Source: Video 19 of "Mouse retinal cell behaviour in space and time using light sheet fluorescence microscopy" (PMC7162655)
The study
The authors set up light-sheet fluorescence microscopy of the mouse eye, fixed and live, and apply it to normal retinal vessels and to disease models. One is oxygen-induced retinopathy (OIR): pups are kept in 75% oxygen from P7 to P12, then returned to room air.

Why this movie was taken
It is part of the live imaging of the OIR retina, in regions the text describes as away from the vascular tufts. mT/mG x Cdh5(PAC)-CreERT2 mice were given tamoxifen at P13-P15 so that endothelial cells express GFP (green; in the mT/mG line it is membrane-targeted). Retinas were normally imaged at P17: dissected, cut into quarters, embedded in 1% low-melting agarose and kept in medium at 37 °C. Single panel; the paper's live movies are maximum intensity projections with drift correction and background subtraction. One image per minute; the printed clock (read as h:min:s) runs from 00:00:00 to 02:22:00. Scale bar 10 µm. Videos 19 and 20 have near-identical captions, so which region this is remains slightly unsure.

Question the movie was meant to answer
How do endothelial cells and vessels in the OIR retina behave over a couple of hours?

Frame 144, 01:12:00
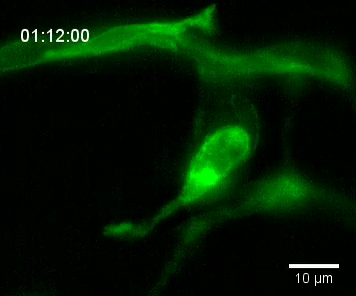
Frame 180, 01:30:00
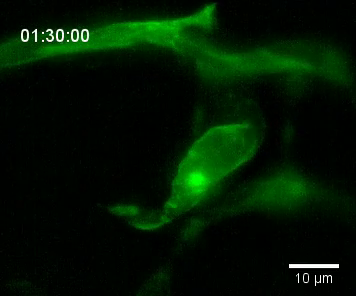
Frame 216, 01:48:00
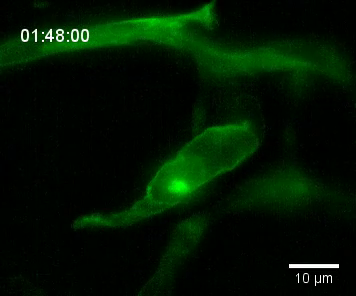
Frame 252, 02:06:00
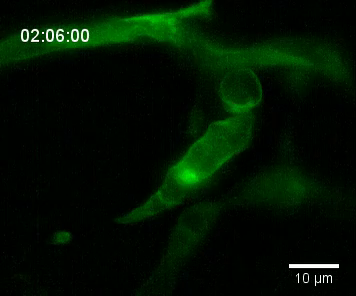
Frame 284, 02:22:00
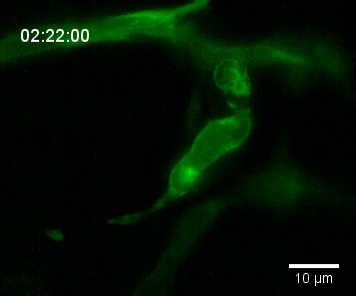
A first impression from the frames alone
A cell tears at one end and blebs at the other about 6 minutes later. Seen: the arm thins, the foot is severed by 1 h 56 min, both sides recoil, and an 8 µm sphere appears at the opposite end between 2 h 1 min and 2 h 2 min. The bleb forms at the far pole, not at the wound. Known: cortical contraction raises internal pressure, and blebs form where the cortex is weakest or detaches. Inference: loss of the anchor, or calcium entry through the torn neck, may have triggered contraction that vented at the far end. Two independent results of one death programme remain possible, and this is one event in one cell.

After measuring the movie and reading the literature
Cell snaps one arm, then balloons opposite
In one isolated blood-vessel cell of a diseased mouse retina, the tip of an arm tore off and six to seven minutes later a bubble 7-8 µm wide burst from the opposite end, but that end had already bulged 20 minutes earlier with the arm intact, so whether the tear caused the bubble is untested.

The causal idea cannot be tested here: there is one tear, one large bleb, one cell, and no reporter of contraction, calcium or death. The one internal test of need goes against it: of two bulging episodes at the far end, one came about 20 minutes before the tear.

What is seen is solid. An endothelial cell lies alone between vessels, with a rounded body and a thin arm ending in a foot. The light path along the arm falls from about 18 grey levels at 1:54 to background at 1:56 and never recovers; earlier thinning never reached background. The stump withdraws by about 3 µm. The foot also shifts outward, but it was already being extended outward before the break, so its recoil is less certain. At 2:02 a sphere appears at the opposite end in a single image step, continuous with the cell, 7-8 µm wide. Drift over these minutes is under one pixel.

Measuring the far end adds evidence on both sides. For a link, all four measurements step outward by 0.3-0.5 µm in the minute of the tear, and three show a clearly faster advance afterwards. Against it, the fourth shows the end already advancing for eight minutes at nearly the same rate. The two ends also moved together for half an hour before the tear, so their joint movement afterwards is not specific. The neck carried rounded swellings well before the break.

The large bleb does not retract in 20 minutes, gathers membrane at its base, gains a second lobe and almost parts from the cell. A dying cell or an unusual motile one would both fit; that is inference.

The source paper partly contains this. Figure 7f displays the same cell with the detached foot at 122 min and the bleb at 133 min, and the text calls the behaviour blebbing-based motility. In the passages read it does not state the order or connect the ends. In the nearest paper opened, cutting Dictyostelium makes the piece without a nucleus bleb while the nucleate half stays quiet, and the authors exclude the wound as trigger. Here the large body blebs instead. Rear retraction followed by advance at the other end is known in Dictyostelium. What remains new is one timed example in a retinal endothelial cell.

None of the four other movies showed the sequence in sampled frames. I favour a common blebbing or dying process (55%) over a contribution from the tear (35%). Laser cutting of such arms, against uncut cells matched for earlier bulging, would decide.

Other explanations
1. Tear biased the far bleb mechanically: about 35%, evidence above.
2. Calcium entry through the torn neck: part of that 35%; no sensor, untested; the 6-7 min delay neither proves nor excludes it.
3. Phototoxic or osmotic stress in the explant: could underlie either main reading. For: isolated cell, hours of imaging. Against, weakly: no comparable large bleb was noticed on the neighbouring vessels in the frames viewed. Untested.
4. Imaging artefact (focus, drift, second cell entering): under 5%. Against: outline continuous with the cell, stable vessel, gap at background for 26 min. A neck leaving the imaged volume is possible, but the stump withdraws.
5. Division: under 5%. The new body is a thin-walled sphere, unlike the apparent division in Video 20.

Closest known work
Nearest, opened at passages: PMC4552846. Cutting Dictyostelium cells with a needle makes the fragment WITHOUT a nucleus bleb (also seen in leukocyte fragments); the nucleate Dictyostelium halves do not bleb, and the authors conclude the wound is not the trigger. Same: severing, then blebbing. Differs: here the large body blebs and the foot does not visibly; cell type, time scale.
PMC5863766 (opened, passages): in Dictyostelium given a repellent, rear retraction comes first and the opposite end protrudes about 16 s later, through actin; blebs rare and not studied. Differs: no tear, seconds not minutes.
PMC11841990 (opened, passages): pressure and water inflow drive zebrafish endothelial tip cells; no tear-linked bleb in passages read.
PMC6391022 (abstract only): bleb filling is redistribution at constant cell volume in zebrafish germ cells.
PMC10165398 (abstract only): partial adhesion loss triggers cortical remodelling and rounding.
Left as new: the timed order, in one endothelial cell in a retinal explant, of foot loss and far-end bleb; no mechanism.

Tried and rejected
My earlier statements that the far end was still before the tear and that it rose every minute after it: narrowed, since 1 of 4 measurements shows prior advance and the 40 deg lines are not strictly monotonic. Whole-cell area as a test of contraction: rejected, as the mask gains or loses the foot and cuts off the bleb region. Fixed-region vessel brightness as bleaching correction: rejected, vessel drifts out; vessel peak used. Foot position at 1:30-1:36 mislocated, not used; the search window for the foot changes at 1:52, so its recoil is approximate. A seesaw between ends: too few cycles to claim. Checks failed on missing files.

